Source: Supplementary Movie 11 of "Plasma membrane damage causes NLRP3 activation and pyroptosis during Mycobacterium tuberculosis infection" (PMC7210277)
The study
The authors infect human monocytes and macrophages with Mtb and use live single-cell imaging and electron microscopy to study membrane damage, inflammasome activation and cell death.

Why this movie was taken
It is part of the tests of whether acidification of the compartment holding the bacteria matters for damage to that compartment. THP-1 cells (human monocytic line, differentiated into macrophages) express galectin-3-mScarlet (magenta), which binds glycosylated proteins normally confined to the inner phagosomal membrane and is used as a marker of ruptured phagosomes. LysoView633 (green) is a pH-sensitive dye marking acidified lysosomes. Mtb expresses BFP (blue); blue and green overlap may look cyan. No inhibitor is mentioned. Single-panel confocal time-lapse; the printed clock (h:min) runs from 00:00 to 01:58, and its zero is not stated to be the time of infection. Scale bar probably 10 µm, as in the matching figure; not stated for the movie.

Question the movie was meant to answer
How do the LysoView and galectin-3 signals at the bacteria behave over time, and how do they relate to each other?

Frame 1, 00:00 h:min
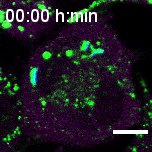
The macrophage holds its Mtb in compartments that are acidic and, as far as galectin-3 can report, still sealed. Normally a phagosome matures by fusing with endosomes and lysosomes while the V-ATPase pumps protons into its lumen. In other work, Mtb resists this maturation and uses its ESX-1 secretion system, with the lipid PDIM, to damage the surrounding membrane. Acid and galectin-3 therefore report on the same membrane from opposite sides: an intact membrane holds a proton gradient and hides its luminal glycans, whereas a breach should let protons leak out and let cytosolic galectin-3 bind those glycans. The movie can show whether the two changes coincide, and in what order.

At clock zero, LysoView is strong along a rod of Mtb near the cell margin and around a second bacterial group deeper in the cell, as bright as in the round, bacteria-free lysosomes nearby. These bacteria have therefore not avoided acidification. BFP sits slightly to one side of LysoView at both sites, which may be channel offset or movement between exposures, so I would not infer lumen shape from it. Galectin-3-mScarlet is diffuse through the cytosol, with no evident accumulation at either site; small or brief lesions could still escape detection.

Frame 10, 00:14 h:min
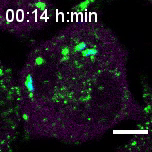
Both bacterial compartments hold their acid for these 14 minutes. LysoView stays strong along the marginal rod and around the deeper group in every frame, while galectin-3 remains diffuse with no spot building up on either. A proton gradient runs down unless it is maintained, so V-ATPase pumping is probably keeping pace with any leak. Lesions too small or brief for galectin-3 to register remain possible.

The compartments are not static. The deeper bacteria shift and reorient into two adjacent rods, each with its own LysoView signal, and small acidic vesicles rearrange between frames, probably by transport along microtubules. By 00:14 one vesicle sits against the end of the marginal rod; that places lysosomes within reach of the phagosome, but contact alone does not show fusion.

BFP stays displaced to the same side of LysoView even as the bacteria turn, which favours channel offset over movement between exposures.

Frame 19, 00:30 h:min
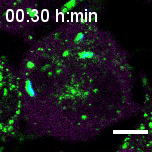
All three Mtb compartments remain acidic and show no galectin-3 sign of rupture. LysoView stays strong on each rod to 00:30, and galectin-3-mScarlet remains diffuse with no lasting spot beside any of them. Half an hour of stable acid argues against a sustained large breach, although small leaks offset by proton pumping or quickly repaired would look the same.

The two deeper bacteria move apart, their centres going from roughly 3 to 5 µm (if the bar is 10 µm), and each keeps its own LysoView signal. They therefore probably occupy separate phagosomes, so each membrane could fail independently. The outer one also turns repeatedly and looks shorter by 00:30, probably through tilting. Motor pulling or cytoplasmic flow could produce this motion.

The vesicle at the end of the marginal rod is no longer distinct at 00:16. Fusion, departure or loss of focus are all possible, and the rod's LysoView shows no clear gain to favour fusion.

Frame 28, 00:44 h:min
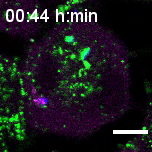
The phagosome of the marginal Mtb ruptures and loses its acid within one two-minute step. At 00:30 LysoView still fills it; at 00:32 that signal is down to near the surrounding level and galectin-3 coats most of the rod, strongest at the end facing away from the deeper bacteria. A breach large enough to admit galectin-3 would also collapse the proton gradient, but two-minute sampling cannot show which came first. The bacterium's BFP persists, so focus drift does not explain the loss, and bright LysoView in the other two phagosomes and the lysosomes argues against dye failure or cell-wide V-ATPase shutdown. No earlier gradual acid loss was evident.

LysoView does not return by 00:44, so nothing suggests resealing with reacidification. Galectin-3 does not decay steadily: it drops by about a third at 00:36 to 00:38, recovers to nearly its starting level at 00:40, and is little over half of it by 00:42 to 00:44. An unevenly coated bacterium turning through the focal plane fits this better than progressive removal of damaged membrane. By 00:44 the bacterium has moved several micrometres and turned, with a faint galectin-3 patch behind it, possibly damaged membrane it has shed. The deeper phagosomes stay acidic and galectin-3-negative, supporting independent failure of each compartment.

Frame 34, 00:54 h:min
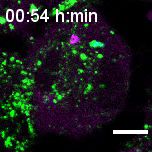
A second Mtb phagosome fails the same way, about 18 minutes after the first, and here the two signals change at different speeds. The outer of the two deeper compartments is still full of LysoView and free of galectin-3 at 00:48. By 00:50 its bright acid signal is already gone while galectin-3 covers only part of the rod; galectin-3 then roughly doubles by 00:52 and holds to 00:54. BFP is still strong at 00:50, so poor focus does not explain the small first coat. Protons can leave as soon as the membrane opens, whereas galectin-3 must reach and fill its glycan sites, so acid loss finishing before galectin-3 binding is expected. The first moments of the breach still fall between frames. LysoView does not return by 00:54.

The third phagosome, a few micrometres away in the same cytosol, stays acidic and galectin-3-negative, so damage is still set locally, probably by each bacterium's own activity on its membrane.

At the marginal Mtb, galectin-3 and BFP fade together by 00:54. The bacterium is therefore probably leaving the focal plane, and this is not evidence of repair or galectin-3 removal. BFP is also weak at the newly ruptured site by 00:54, through tilting, defocus or the bacterium separating from its damaged membrane. A faint BFP patch without LysoView or galectin-3 lies beyond its outer end at 00:50 to 00:52, perhaps another bacterium mostly out of focus.

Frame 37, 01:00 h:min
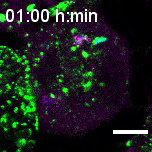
The second ruptured Mtb phagosome stays leaky while its damaged membrane reorganises. Galectin-3 is compact to 00:56, then spreads by 00:58 into a patchy, elongated coat reaching toward the still-acidic third phagosome. Its total signal is little changed at 01:00, so the marked membrane is being redistributed with no sign of loss. BFP strengthens within this coat at 00:58 to 01:00, so the bacterium probably tilted or left focus earlier rather than separating from its membrane. Its reorientation could itself explain the longer shape, although membrane fragmentation could also contribute.

LysoView does not refill this compartment. A few small LysoView-positive points overlap galectin-3 at its inner end by 01:00. These are probably acidic vesicles lying alongside; lysosomes fusing with or engulfing the damaged membrane are possible, but one frame cannot show it.

The third phagosome moves slightly outward while the coat extends to within about 2 µm of it, yet it keeps its acid and excludes galectin-3, so proximity to a ruptured neighbour has not been enough to breach it. At the first rupture site, faint, blurred BFP and galectin-3 persist side by side, consistent with a bacterium partly out of focus.

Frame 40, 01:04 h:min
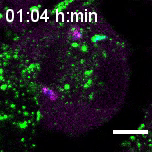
The first Mtb to rupture its phagosome still carries galectin-3-marked membrane about half an hour later, without acid. Its BFP and galectin-3 sharpen together at 01:02 and resolve by 01:04 into a rod with galectin-3 strongest toward both ends. This return supports the earlier reading that the fading was loss of focus. Fresh galectin-3 recruitment could add to the signal, but would not explain BFP sharpening too. LysoView is absent along the rod, so neither resealing with reacidification nor delivery into an acidic lysosome is evident.

At the second rupture, the galectin-3 coat contracts back to a compact patch around BFP and moves away from the third phagosome, so its elongation at 01:00 was probably a brief change of orientation or shape. Small acidic vesicles still border it, but they shift between frames and do not fill it, which favours passing contact over stable fusion so far.

The third phagosome remains strongly acidic and galectin-3-negative.

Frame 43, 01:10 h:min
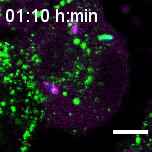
Both ruptured Mtb compartments stay breached without regaining acid. At the first, about 38 minutes after rupture, galectin-3 still marks two patches flanking the BFP signal, the brighter end switching between frames, probably as the bacterium tilts. A persistent lysosome stays about 2 to 3 µm from one end while LysoView remains absent along the rod, so nearby lysosomes have not restored acidity.

At the second, galectin-3 stays compact with a brighter core by 01:08 to 01:10, and weak BFP lies within and beside it. At 01:06 to 01:08 another weak BFP streak leads outward from the patch, partly behind the clock, and the two parts together look bent. Two bacteria lying against each other fit this better than one tilted rod, though a bacterium partly outside its damaged membrane remains possible. From 01:06 a small spot positive for both LysoView and galectin-3 stays at the patch's outer edge. It could be damaged membrane captured into an acidic compartment, as in lysophagy, or simply an acidic vesicle overlapping the patch; no transfer is visible.

The third phagosome shifts about 2.5 µm toward the cell margin, fully acidic and galectin-3-negative, so it tolerates transport and reorientation without detectable rupture.

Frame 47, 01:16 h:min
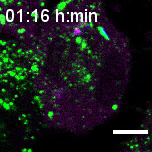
Neither ruptured compartment shows sustained reacidification, although acidic vesicles pass close to both. At the first rupture site, BFP and most of the galectin-3 disappear together by 01:12, leaving a dim galectin-3 patch. A round, LysoView-bright vesicle occupies the site at 01:14 but is gone by 01:16, when faint, blurred galectin-3 and BFP show again. The bacterium has therefore probably dropped out of focus once more while a lysosome moved through. Capture of damaged membrane by that lysosome is possible, but no transfer is visible.

At the second, galectin-3 remains a compact patch. By 01:16, weak BFP runs from it toward the third phagosome as a connected streak about 6 µm long, with small acidic vesicles alongside. Before rupture this bacterium looked about 3 to 4 µm long, so the streak probably includes two bacteria end to end, only one of them in galectin-3-marked membrane, although the earlier rod may have been shortened by tilt.

The third phagosome swings to a steeper angle yet stays acidic and galectin-3-negative, about 26 minutes after its neighbour ruptured.

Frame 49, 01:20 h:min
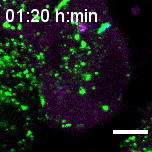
The third Mtb phagosome turns by roughly a right angle in four minutes and still keeps its acid. It looks shorter at 01:18, then lies along a new axis by 01:20, with strong LysoView and no galectin-3 throughout. Motor pulling or cytoplasmic flow probably turns it. Thirty minutes after its neighbour ruptured, neither that leak nor this reorientation has breached it.

At the second rupture, galectin-3 stays a compact patch on one end of the weak BFP streak. At 01:18 the outer BFP part, about 3 µm long, lies apart from the patch with almost no LysoView and little galectin-3; by 01:20 the two parts join again over about 6 µm toward the third phagosome. Two bacteria, or a chain of two, fit this separation better than one rod. The outer one may lie in cytosol free of membrane, in an intact but neutral compartment, or partly out of focus, which would weaken all its signals. Acidic vesicles remain beside the patch without filling it.

At the first, a bright galectin-3 spot returns beside blurred BFP at 01:18, then both dim by 01:20. The damaged membrane therefore persists, its visibility probably set by focus, and LysoView does not return around the bacterium.

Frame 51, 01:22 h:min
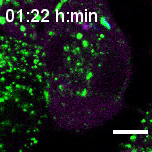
The third Mtb phagosome swings back through roughly a right angle within two minutes, yet keeps its acid. LysoView still fills it at 01:22 and galectin-3 remains absent, 32 minutes after its neighbour ruptured. Rapid reversal of its turning suggests changing motor pulls or cytoplasmic flow, or tumbling partly through the focal plane, and shows again that such movement does not by itself breach the membrane.

At the second rupture, galectin-3 dims but stays compact with weak BFP at its rim, while a separate BFP rod about 3 µm long lies about 3 µm away toward the third phagosome. This outer rod has neither LysoView nor galectin-3 above the surrounding cytosol. It is therefore either a bacterium free of marked membrane, one in a neutral unruptured compartment, or one too far out of focus to report either signal. Patch and rod shift together by about 1 µm, but two nearby lysosomes drift the same way, so local cytoplasmic flow could carry separate objects equally well. LysoView does not refill the patch.

At the first, BFP and galectin-3 are barely detectable and blurred, probably still out of focus; a small acidic vesicle lies nearby without restoring acid around the bacterium.

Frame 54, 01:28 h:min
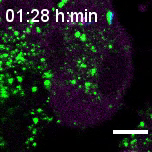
The third Mtb phagosome keeps its acid through another cycle of turning. It lies flat at 01:24, looks compact at 01:26, probably from tilting, then stands upright at 01:28 after moving about 2.5 µm in one step. LysoView stays strong and galectin-3 absent, 38 minutes after its neighbour ruptured, so neither this handling nor the nearby leak has breached it.

At the second rupture, the galectin-3 patch fades at 01:24 to 01:26 and is partly hidden by the clock. By 01:28 BFP lies nearer to it, about 1.5 rather than 3 µm. A tilting bacterium attached to its damaged membrane or two independently moving objects would both fit, so partial escape remains unproven. Two lysosomes draw closer together beside it, without visibly reacidifying it.

The first bacterium is no longer clearly detectable, so its compartment cannot be judged now.

In the adjoining macrophage, LysoView-bright vesicles cluster and separate near the shared border without evident BFP, consistent with ordinary lysosome traffic.

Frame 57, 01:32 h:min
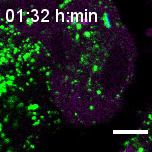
The third Mtb phagosome still holds its acid, 42 minutes after its neighbour ruptured. LysoView lines the rod at every time point and galectin-3 does not gather on it, while the compartment tilts and drifts about 1 to 1.5 µm inward by 01:32. Its LysoView looks somewhat patchier then, but one frame during a change of tilt is not evidence of proton leak.

At the second rupture, galectin-3 and BFP remain close together, partly hidden by the clock, and by 01:32 some galectin-3 seems to overlap the BFP. That weakens the case for a bacterium separated from its damaged membrane. An acidic spot lies against the patch, but sustained refilling is not shown.

A faint, blurred patch of BFP and galectin-3 appears by 01:32 in the cytosol far from the third phagosome; it may be the first bacterium out of focus.

In the adjoining macrophage, two large acidic vesicles leave the shared border by 01:30, through transport or loss of focus.

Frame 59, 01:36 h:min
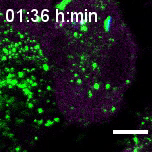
The first Mtb is still surrounded by galectin-3-marked, unacidified membrane about an hour after rupture. At 01:34 a bright galectin-3 patch beside BFP sharpens where the faint blur lay two minutes earlier, with no LysoView filling it, then fades again by 01:36. This supports that blur being the first bacterium out of focus. Both signals sharpening together at the same place argues for movement through the focal plane over a new rupture, though fresh galectin-3 binding could contribute.

The third phagosome stays strongly acidic and galectin-3-negative as it swings upright, 46 minutes after its neighbour ruptured. LysoView is again continuous along the rod by 01:36, so its patchiness at 01:32 was probably tilt rather than proton leak.

At the second rupture, a diffuse galectin-3 patch with a LysoView-bright point in it lies about 4 µm from weak BFP by 01:36, partly hidden by the clock. The point could be damaged membrane taken into an acidic vesicle, or a lysosome lying over it. This reopens the possibility that bacterium and damaged membrane have separated, but with more than one faint object here the pairing is uncertain.

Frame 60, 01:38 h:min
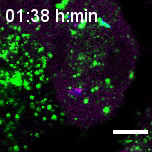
The first Mtb remains in galectin-3-marked membrane without acid, about 66 minutes after rupture. Its BFP and galectin-3 sharpen together by 01:38 where nothing clear lay at 01:36, and galectin-3 runs along one flank, strongest toward the ends, much as at 01:04. That repeated pattern suggests a lasting partial coat on one damaged phagosome brought back into focus. A small acidic vesicle sits near one end, but LysoView does not fill the rod.

The third phagosome swings to an oblique angle, still acidic and galectin-3-negative 48 minutes after its neighbour ruptured. LysoView is weaker toward its outer tip, probably from tilt or channel offset.

At the second rupture, a compact galectin-3 spot touches one BFP patch, and a smaller BFP patch beside LysoView lies 3 to 4 µm away, partly behind the clock. Damaged membrane therefore still adjoins a bacterium here, and the second patch again suggests more than one Mtb in this region. Which belongs to the ruptured phagosome cannot be decided.

In the adjoining macrophage, lysosomes gather into a more compact cluster without evident BFP, probably through motor transport.

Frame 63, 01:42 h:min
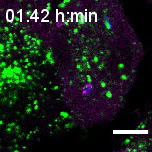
The third Mtb phagosome is still acidic and galectin-3-negative 52 minutes after its neighbour ruptured, but its LysoView changes. Continuous along the rod at 01:40, it is dimmer by 01:42 and concentrated toward the inner end. BFP also weakens at the outer end, so tilt is a likely part of this. A leak should lower acid through the whole connected lumen, as in both earlier ruptures, so loss in one half alone argues against it, although a small or early leak remains possible. Lysosomes elsewhere in the cell keep their brightness.

The first Mtb keeps its damaged membrane 70 minutes after rupture. Galectin-3 brightens into two patches at 01:40 and by 01:42 caps both ends of the turned rod, again consistent with a lasting partial coat returning to focus. A small LysoView point touches one end without filling the compartment, so reacidification is not evident.

At the second rupture, a diffuse galectin-3 patch shows at 01:40 to 01:42 close to where one lay at 01:36, on the side away from the third phagosome and with no clear BFP in it. It has probably persisted there, partly behind the clock, so damaged membrane may last without visible acid. The bacterium may be out of focus or hidden, which leaves separation unresolved.

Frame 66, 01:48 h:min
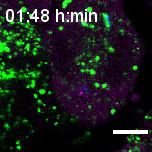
The third Mtb phagosome dims and recovers its acid signal without admitting galectin-3. LysoView rises part of the way at 01:44, drops again in the outer half at 01:46 although BFP spans the whole rod, and is strong along its full length by 01:48, 58 minutes after its neighbour ruptured. Tilt explains the 01:46 dip less easily than the one before it. A thin or uneven acidic lumen around the outer half, or a brief leak that pumping and repair reversed, could contribute; a leak should however have dimmed the inner half too.

The first Mtb keeps its damaged, unacidified membrane 76 minutes after rupture. Galectin-3 brightens into several patches around BFP at 01:44, then both signals blur at 01:46, leaving a small galectin-3 spot beside weak BFP by 01:48. Parallel fading again points to tilt or defocus rather than membrane removal. Lysosomes pass within a few micrometres without refilling the compartment.

At the second rupture, a diffuse galectin-3 patch about 2 µm across persists at 01:44 to 01:46 with small LysoView points over it, then is mostly hidden behind the clock by 01:48. Acidic vesicles are therefore meeting this membrane, but neither reacidification nor bacterial escape can be judged.

In the adjoining macrophage, the compact lysosome cluster loosens and partly extends into a row, probably along microtubules.

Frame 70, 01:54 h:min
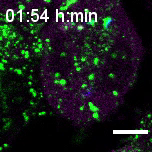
At the second rupture, damaged membrane may now be meeting acidic vesicles. A diffuse galectin-3 patch lies just below the clock, and a compact spot positive for both galectin-3 and LysoView stays beside it from 01:50 to 01:54, clearest at 01:52. This could be membrane captured by lysophagy, or a lysosome overlapping the patch. By 01:54, BFP with LysoView also appears about 3 µm from that spot, toward the third phagosome. It may be the second bacterium regaining acid, or another bacterium in an acidic compartment; one frame partly behind the clock cannot exclude a passing lysosome.

The third phagosome stays acidic and galectin-3-negative 64 minutes after its neighbour ruptured, looking shorter and broader as it probably tilts.

At the first, galectin-3 and BFP are both visible at 01:50, neither is clear at 01:52, and mainly weak BFP returns by 01:54, without LysoView filling; this fits defocus more than clearance.

The infected macrophage's galectin-3-filled cytosol extends roughly 3 µm toward its neighbour by 01:54, while the neighbour's large lysosome clusters break up into scattered vesicles. Spreading of one cell or retraction of the other could explain the moved border.

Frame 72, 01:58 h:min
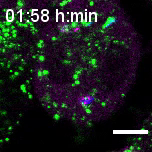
The first Mtb still carries galectin-3-marked membrane 86 minutes after rupture. BFP and several galectin-3 patches sharpen together by 01:58, fitting a return to focus, although renewed galectin-3 binding could contribute. Small LysoView points touch the bacterium, but acid does not fill the compartment.

At the second rupture, the compact galectin-3 spot partly separates from LysoView at 01:56 and lies beside a lysosome without acid signal by 01:58. This weakens the lysophagy reading at 01:54 for that spot. The diffuse patch changes the other way: by 01:58 it holds a weak BFP rod about 3 µm long, with galectin-3 and LysoView over it. This may be the second bacterium in damaged membrane that acidic vesicles surround or refill. BFP with LysoView but little galectin-3 also persists about 4 µm from the compact spot. As both BFP objects are present at once, apart from the first and third Mtb, this one is probably a fourth bacterium in an acidic compartment.

The third phagosome turns yet ends acidic and galectin-3-negative, 68 minutes after its neighbour ruptured. Across the movie, both observed ruptures paired abrupt acid loss with galectin-3 recruitment within one two-minute step, from strongly acidic compartments. At the second, acid loss was nearly complete while galectin-3 was still accumulating, but which began first remains unresolved. Acidity alone did not predict rupture.

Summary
Acid and galectin-3 report on the same phagosomal membrane: an intact membrane holds the V-ATPase's proton gradient and hides luminal glycans from cytosolic galectin-3, and a breach undoes both. At 00:00 this macrophage's Mtb lie in strongly LysoView-positive compartments without galectin-3. The marginal phagosome fails between 00:30 and 00:32, losing acid and gaining galectin-3. One of two deeper phagosomes fails the same way between 00:48 and 00:50, while lysosomes elsewhere in the cell stay acidic. The third turns and drifts repeatedly and stays galectin-3-negative to 01:58; half of it dims in LysoView at 01:42 to 01:46 and recovers, probably largely through tilt. Each membrane therefore fails independently. In other work, ESX-1 and PDIM drive such damage; this movie does not test them. The first bacterium still carries patchy galectin-3 without acid filling at 01:58, its intermittent visibility probably set by focus. The second's late fate is uncertain, because two galectin-3 patches and probably a fourth bacterium share the region near the clock.

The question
The compartments keep strong LysoView until rupture, then lose it within the same two-minute step in which galectin-3 arrives (00:30 to 00:32 and 00:48 to 00:50). The third phagosome shows the converse, with acid and no galectin-3 to 01:58. The movie therefore clearly shows that acidic compartments can rupture and that the two signals are locally near-exclusive at the time of damage. It answers the order only partly. At the second rupture acid is almost gone at 00:50 while galectin-3 is at about half the level it reaches at 00:52, so acid loss completes first there; which begins first is hidden. Lasting acid loss is well supported at the first site (01:04, 01:38, 01:58) but not at the second, where LysoView overlaps galectin-3 and BFP by 01:58. This movie cannot say whether acidity is required. The study's Movie 12 suggests it is not: one bacterium there gains galectin-3 at 02:36 from a compartment without LysoView, and another loses LysoView at 00:08 without clear galectin-3, so the signals can uncouple. In mouse phagocytes, bafilomycin increased Mtb phagosomal rupture (PMC4450080), so strong acid here did not protect as that work might predict.

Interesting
First, three phagosomes sharing one cytosol have different fates: ruptures about 18 minutes apart, and one survivor 68 minutes after the second. Local bacterial secretion or membrane repair may set the timing. I am confident of the difference, not its cause. Imaging an ESX-1 reporter with ESCRT-III, and comparing ESX-1 mutants and ESCRT depletion, would test this.

Second, galectin-3 still forms a partial coat on the first bacterium 86 minutes after rupture, although lysosomes pass close by. Slow or blocked lysophagy could explain it. Persistence is fairly certain; partial coating could reflect tilt. Volumetric imaging with LC3 and galectin-8 would help.

Third, a weak BFP rod near the second rupture lacks both LysoView and galectin-3 at 01:18 to 01:22, and a similar one is LysoView-positive at 01:54 to 01:58. It could be a bacterium outside marked membrane that is later enclosed in an acidic compartment, or different bacteria crossing the focal plane. Confidence is moderate that more than one bacterium is there, low for recapture. Fast three-dimensional tracking followed by correlative electron microscopy would distinguish these.

